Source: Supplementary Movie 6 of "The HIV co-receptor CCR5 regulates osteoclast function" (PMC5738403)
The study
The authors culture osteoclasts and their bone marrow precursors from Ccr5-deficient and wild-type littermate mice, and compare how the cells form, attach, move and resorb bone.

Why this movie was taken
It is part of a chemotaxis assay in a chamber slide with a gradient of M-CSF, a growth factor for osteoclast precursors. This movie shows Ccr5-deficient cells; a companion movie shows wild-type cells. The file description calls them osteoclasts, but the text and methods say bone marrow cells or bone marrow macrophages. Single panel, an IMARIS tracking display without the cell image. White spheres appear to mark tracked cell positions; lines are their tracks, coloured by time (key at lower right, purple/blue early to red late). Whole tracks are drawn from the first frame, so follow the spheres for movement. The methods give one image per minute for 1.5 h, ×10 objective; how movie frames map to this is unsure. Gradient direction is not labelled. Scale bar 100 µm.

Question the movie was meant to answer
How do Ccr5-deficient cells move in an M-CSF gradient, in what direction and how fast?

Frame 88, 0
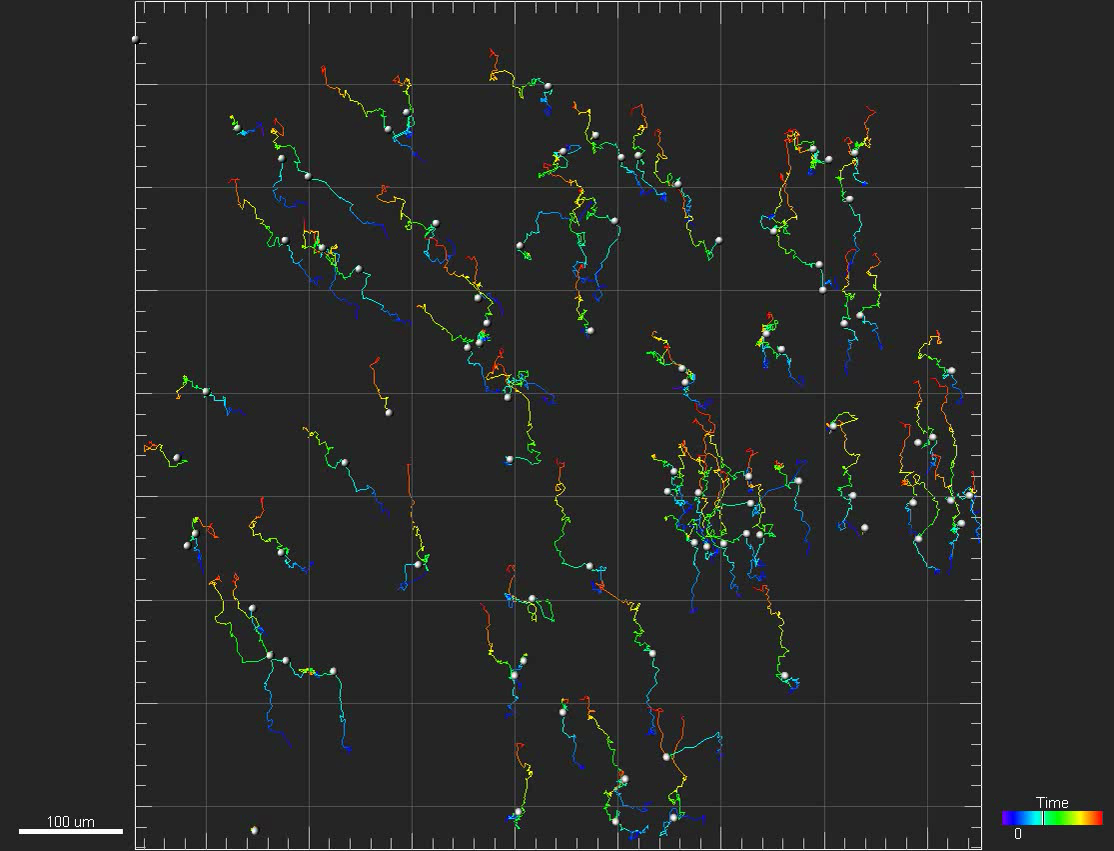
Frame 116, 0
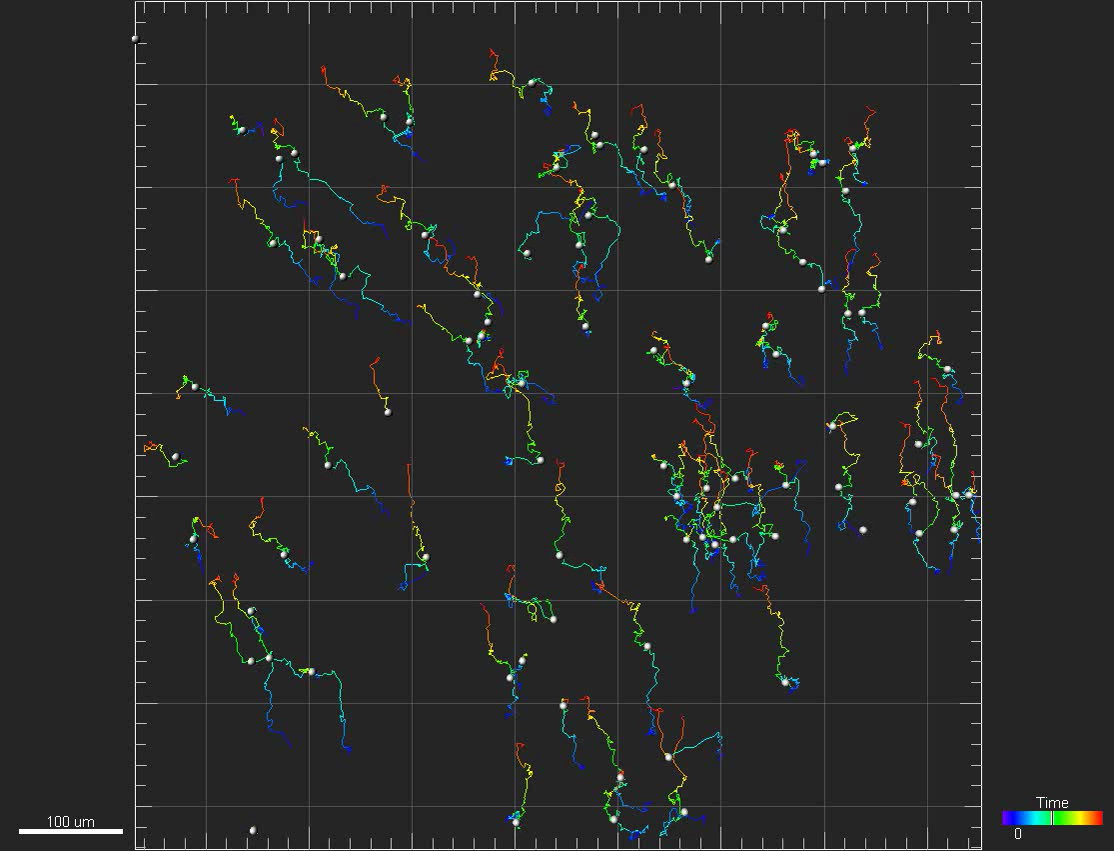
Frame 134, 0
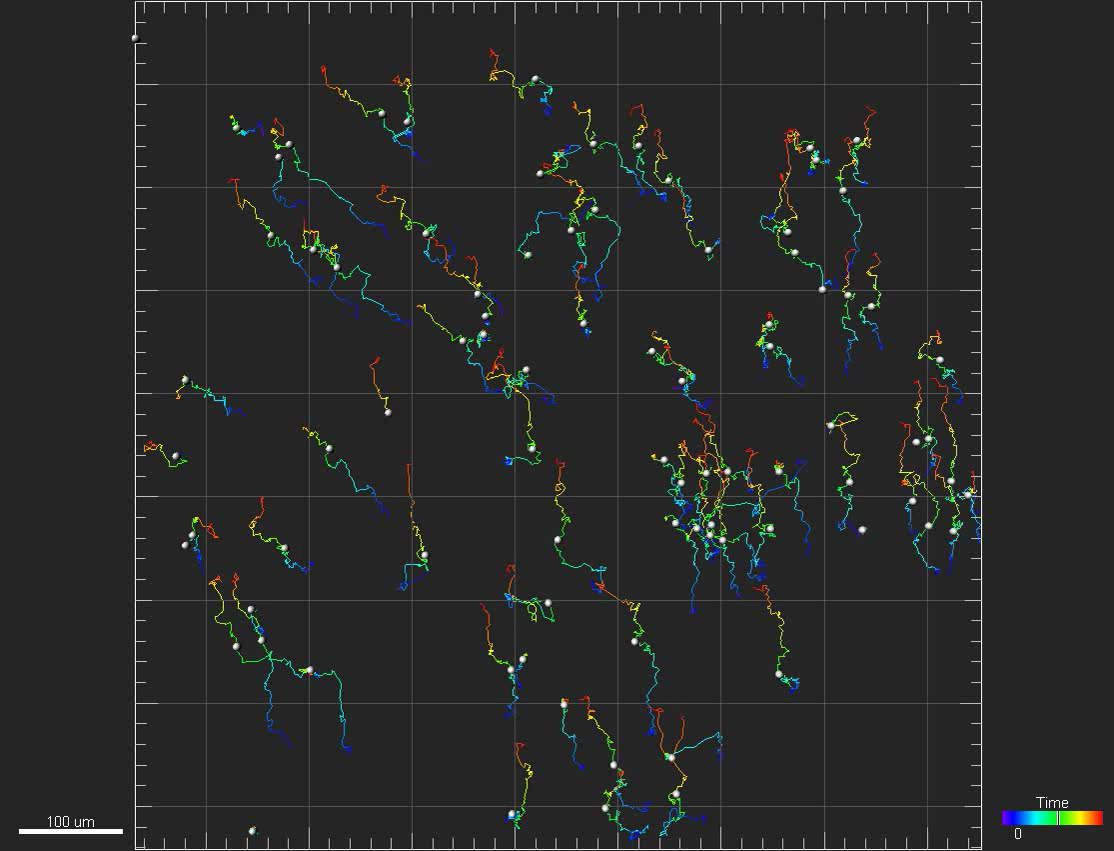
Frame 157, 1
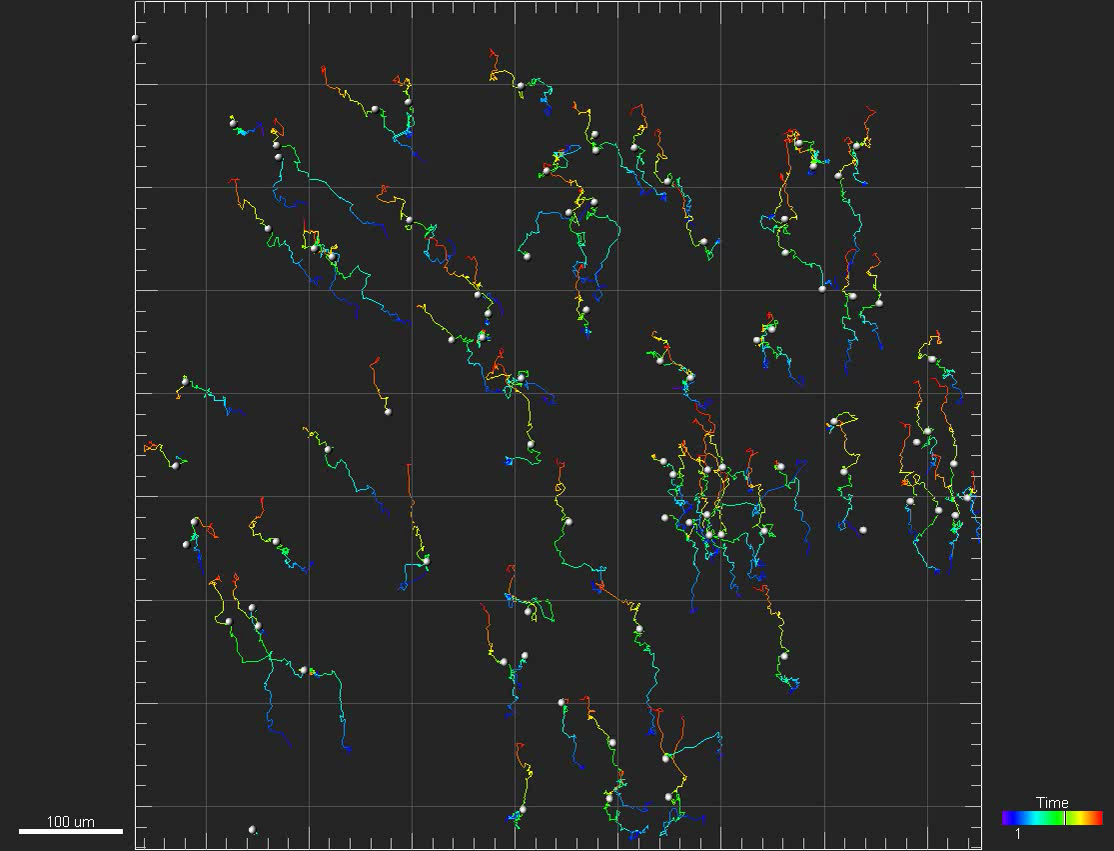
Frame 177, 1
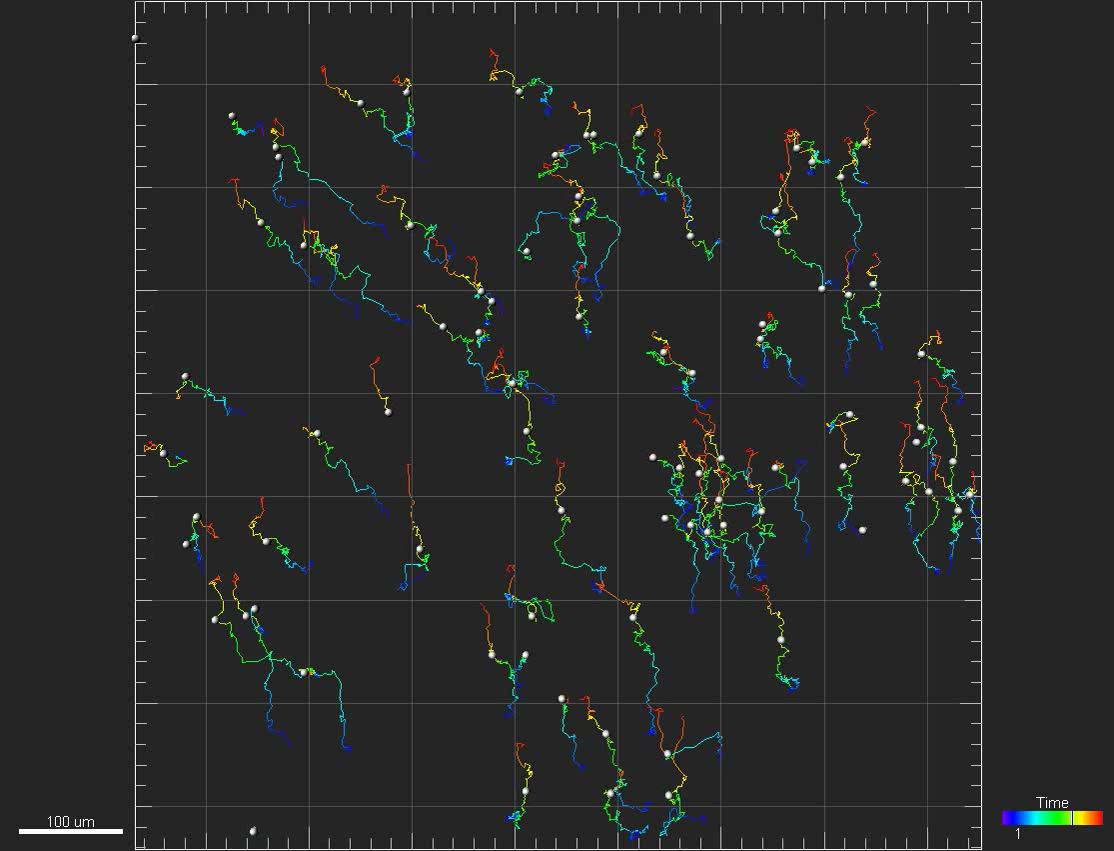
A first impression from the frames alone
Ccr5-deficient cells surge and stall together in field-wide waves. Independent walkers should average to a smooth advance. Here mean forward progress falls to about zero and recovers across separate regions at once, with stalls near 40-50%, 60%, 80% and after 94% of the time key and the fastest advance near 90-94%. If the key spans about 107 minutes, the stalls are very roughly 16-21 minutes apart, but four events do not prove a rhythm. Parked cells hold still, so this is not stage movement. Guesses: intermittent flow pushing weakly attached cells, an unsteady M-CSF gradient, temperature cycling, or a secreted signal the cells share. The wild-type companion, measured the same way, showed no clear waves, but each genotype is one field.

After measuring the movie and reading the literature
Migrating cells lose and regain direction in unison
In one field of Ccr5-deficient bone marrow cells moving toward a growth factor, 74 of 79 mobile cells moved forward faster in the same shared periods, and between these the group lost its forward direction about every 18 minutes, possibly because the liquid or growth-factor gradient in the chamber was disturbed.

What is untested comes first. There is one field per genotype and no bead, dye, temperature or raw-image record, so neither the cause nor any role of Ccr5 can be tested here.

The observation itself holds. Bone marrow cells from a Ccr5-deficient mouse advance toward M-CSF in shared surges. Forward velocity was higher in surges than in stalls in 74 of 79 mobile cells and in 0 of 6 parked ones; with the periods set by half of the cells, 94% of the other half followed. The spread of the mean over time is 0.66 µm/min against 0.25 for time-shifted tracks. The pattern belongs to the group: only 14 of 79 cells follow all five surges. Two of the six stalls are partial. Spacing is near 18 min, but the first half of the record alone does not establish a rhythm (p=0.14).

"Stall" is the wrong word. Mobile cells keep moving at 1.44 µm/min in stalls, against 2.11 in surges and 0.28 for parked spheres. What disappears is direction: about half go up and half down. Sideways drift continues, -0.37 in stalls and -0.27 in surges. The swing lies mainly along the M-CSF axis shown in Supplementary Fig 5C, although x velocity also carries a smaller, non-rhythmic shared part.

Parked spheres do not follow, which argues against image drift. The wild-type field shows no such wave, although half its size would have been detected.

Regions about 400 µm apart change within about a minute, and isolated cells respond as crowded ones do. I infer, at about 50%, an external disturbance of flow or gradient. The nearest paper I opened, on this chamber's design, warns that bubbles respond to temperature, drive flow and disturb gradients. Evidence against simple pushing is real: the deepest stall is not clearly backward (-0.20, CI -0.44 to 0.04), and faster-advancing cells respond more. Repeated weakening of the M-CSF cue fits these better, but flow and gradient cannot be separated. A fast or bath-wide signal made by the cells remains possible.

The source paper averages over time and reports comparable migration. I found no mention of these waves there or in the searches. What is new is the measured group behaviour in one field; it may well be a chamber effect. If so, cells within a field are not independent samples.

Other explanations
(a) Image or stage translation, 0.03. Needs all spheres to shift. Against: 0 of 6 parked spheres rise in surges; slopes -0.05 to -0.16, where translation needs 1. In 12 genuine cells during x-still periods the pooled slope is 0.00, but individual slopes range from -0.49 to 1.50 and being still in x favours parked cells.
(b) Focus or centroid artefact, 0.05. The needed test (raw images) cannot be run. Against: advance accumulates as a staircase.
(c) Tracking, display or time-base fault, 0.04. Against: even steps after frame 1, held-out halves agree, the same pipeline gives no wave in WT.
(d) Temperature acting directly on motility, 0.1. For: total 4-min speed does fall, 2.11 to 1.44. Against: sideways speed is not lower.
(e) Shared cell-made signal, 0.17, including a Ccr5-specific form at about 0.05. Against: no detectable lag, no crowding effect. A fast or bath-wide signal is not excluded; genotype and chamber are fully confounded. No conditioned-medium or blockade test exists.
(f) Chance synchrony, <0.01. Remaining probability: unknown causes.

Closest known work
Nearest, opened (passages): PMC3118187, µ-Slide Chemotaxis design paper. Same: chamber, and the warning that temperature-driven bubbles cause flow and disturb gradients. Left as new: a measured, field-wide, roughly 18-min loss and return of direction in cells, in one field; whether it shares that cause is untested.
Opened (passages): PMC13061319, mouse macrophages deplete C5a and move as a synchronized front. Same cell type and shared guidance; differs in attractant and in being a travelling front, not simultaneous repeated loss of direction.
Opened (passages): PMC3261183, WASp and macrophage protrusions toward CSF-1; single cells, no population rhythm.
Not opened: PMC3547869, PMC4938087 (Dictyostelium collective oscillation and cAMP waves), PMC10499792 (actin waves synchronizing confined cells), PMC3562318 (Nox2 and CSF-1 chemotaxis), seen as abstracts in checks.

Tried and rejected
Chance (time shift), stage drift, motility arrest, travelling wave, crowding, WT insensitivity (injected wave), AR(1) noise; on recheck, held-out halves, per-cell counts, backward phase, region-chosen sideways drift, equal-number KO against WT, half-record rhythm. Corrected from my first version: left-going sideways change (-0.65 to -0.43) becomes -0.68 to -0.62 (SE of difference 0.11) with epoch-based stalls; I no longer use the intercept in a check as evidence for pushing, since only 8 cells bear on it. Surge strength is not a stable cell property: surge-to-surge correlations run from -0.35 to 0.49. x velocity also has some shared fluctuation (SD 0.33 against null 0.23), with no clear rhythm, so shared movement is not purely axial. A check failed for memory; the linking in a check was replaced by a check. Searches cover titles and abstracts only.

